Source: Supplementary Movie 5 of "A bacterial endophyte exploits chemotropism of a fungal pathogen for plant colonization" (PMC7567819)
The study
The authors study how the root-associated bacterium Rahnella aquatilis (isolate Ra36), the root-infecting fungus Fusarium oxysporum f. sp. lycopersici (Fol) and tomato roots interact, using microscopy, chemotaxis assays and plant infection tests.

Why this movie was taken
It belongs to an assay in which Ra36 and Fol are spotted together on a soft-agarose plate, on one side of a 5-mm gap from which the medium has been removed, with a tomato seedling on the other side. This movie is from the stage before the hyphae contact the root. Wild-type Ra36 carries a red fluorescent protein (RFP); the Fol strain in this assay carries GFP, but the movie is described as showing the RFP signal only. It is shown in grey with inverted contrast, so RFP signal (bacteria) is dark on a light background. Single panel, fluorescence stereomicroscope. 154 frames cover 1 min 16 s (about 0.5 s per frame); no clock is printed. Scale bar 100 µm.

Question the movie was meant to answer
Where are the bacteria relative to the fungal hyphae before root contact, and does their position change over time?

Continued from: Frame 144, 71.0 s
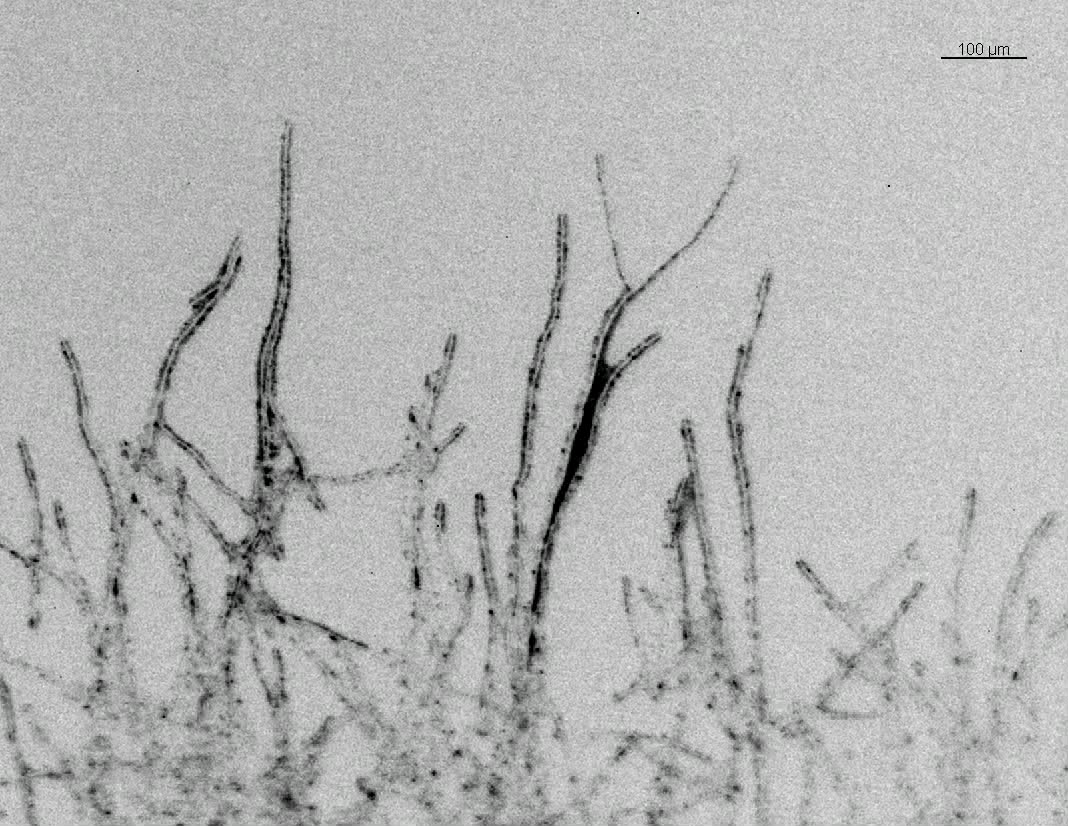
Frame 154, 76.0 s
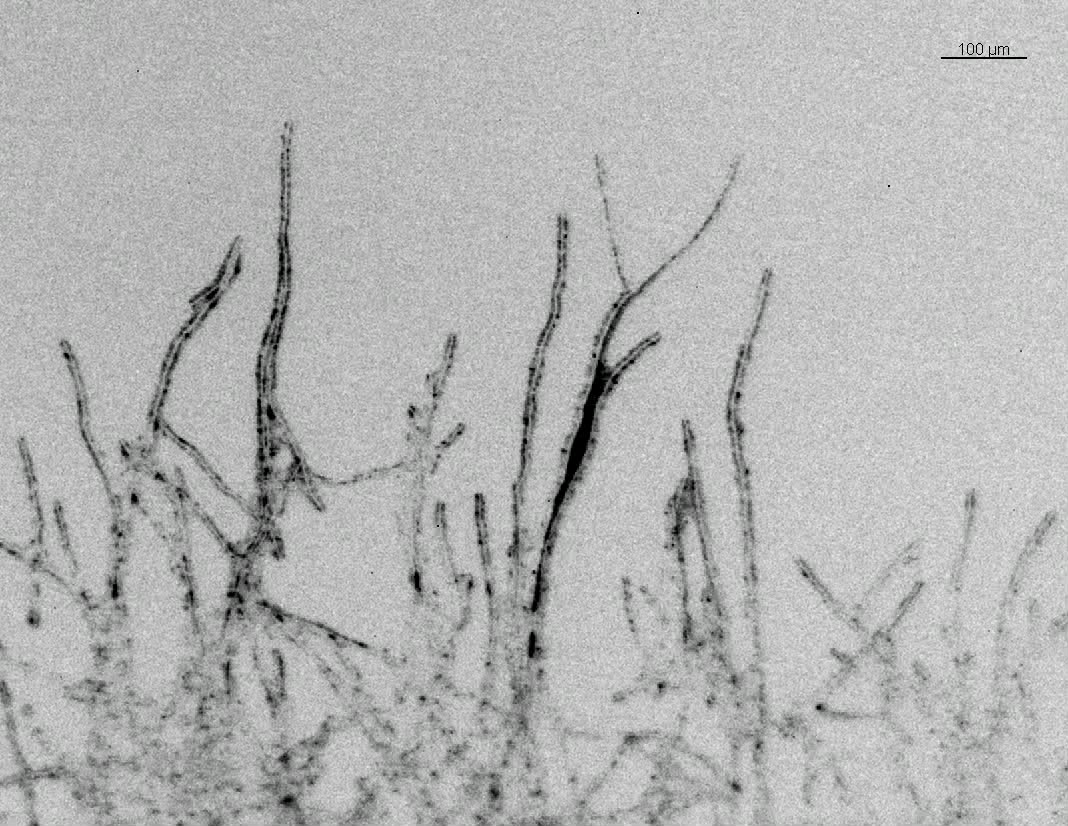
Ra36 is still exchanging cells along Fol as the movie ends. The crowd at the end of the short hypha thins from about 71.6 s and its lower stretch becomes traceable by 74.5–76.0 s, so cells that had gathered at that tip spread back along the hypha. The wedge on the tall hypha has not emptied: it darkens again by about 73–73.5 s and, though lighter than earlier, remains at 76.0 s. The linking strand stays well occupied and is lined to the neighbouring hypha at the end.

Over 76 s, the reservoir below the fork keeps its outline and no Ra36 visibly enters the open gap. The bacterial outlines of several hyphal ends have moved outward by 3–5 µm, others not at all. That is the pace expected of slow tip growth, although cells reaching closer to an unseen apex would look alike. The leading stretches carry no more cells than at the start.

Before root contact, then, Ra36 lines the hyphae out to their visible ends, creeping near the leading tips and moving faster behind them. Swimming in a surface film is the likeliest cause, but wild-type cells alone cannot exclude flow.

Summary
Fol provides the scaffold and Ra36 the traffic. The hyphae project into the medium-free gap, and RFP-labelled Ra36 lines them to their visible ends from 0 s, often as two beaded rows around a paler core. Probably the cells swim in a water film on the hyphal surface, as on "fungal highways" in other pairs (Serratia on Mucor, PMC5780524), though flow could also carry them.

The pace differed along the network. On the leading shafts of the tall hypha and its neighbour, spots persisted and crept, often at about 1 µm per second or less; in the junction and mat the pattern was largely redrawn each half-second. On the linking strand some spots travelled at about 8–12 µm per second, in both directions. Cells pooled reversibly where hyphae converge. The tangled junction filled at 11.4–14.9 s, at 37.8 s and at 56–57.6 s, loosening each time within a few seconds. The pool at the base of the linking strand lost about a quarter of its signal at 62–65.6 s. The wedge on the tall hypha and the reservoir below a fork persisted. One short hypha collected cells at its tip at about 62–70 s and then lost them. Ra36 thus redistributed within an existing network, while several hyphal ends advanced only 3–5 µm.

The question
Largely answered. Position is clear: at 0 s Ra36 already lies along the hyphae out to their visible ends, and no Ra36 visibly enters the open gap by 76.0 s. The paired rows suggest surface cells, but without the GFP channel the hyphal wall and any bacterium-free tip are invisible. Positions do change within seconds, best shown by the junction at 9.4–16.9 s, the linking strand at 29–43 s and the short hypha's tip at 62–76 s. Total signal on the leading stretches stayed nearly constant, so no net build-up toward the root occurred in this time. The fastest cells could not be followed individually. Opposite movements in the two rows of the linking strand at 67–70 s favour swimming over a single flow, but films that pulse and invert bacterial flow are known in another pair (PMC13637486). A flagellar mutant or inert beads would help.

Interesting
First, the reservoir below the fork lasts all 76 s, while smaller pools turn over. It could be a capillary pool with constant exchange or an attached, biofilm-like mass. Its outline is certain to persist, but its signal is saturated, so its inner turnover is unknown. Photobleaching part of it would test this: rapid recovery means exchange.

Second, cells creep near the leading tips but move faster behind them. Crowding, a thinner film or attachment near the growing end could slow them. I am confident of the difference on two long hyphae, less of its cause. Most paired rows lie about 6–8 µm apart, close to the spacing on a single Fol hypha in the companion movie, so hyphal bundles need not be invoked except low on the tall hypha, where three rows run together. Imaging GFP, RFP and a dye in the water film together would separate film thickness from attachment.

Third, a group on the linking strand stayed lodged at one place from about 47 to 67 s and then broke up in both directions, while the far stretch repeatedly emptied and refilled. Attachment there seems loose and reversible. Confidence is moderate, since successive cells at one spot could mimic a lodged group and contact with the neighbour is unproven. Fast confocal tracking of sparse labelled cells at different humidities would test crossing and film limitation.

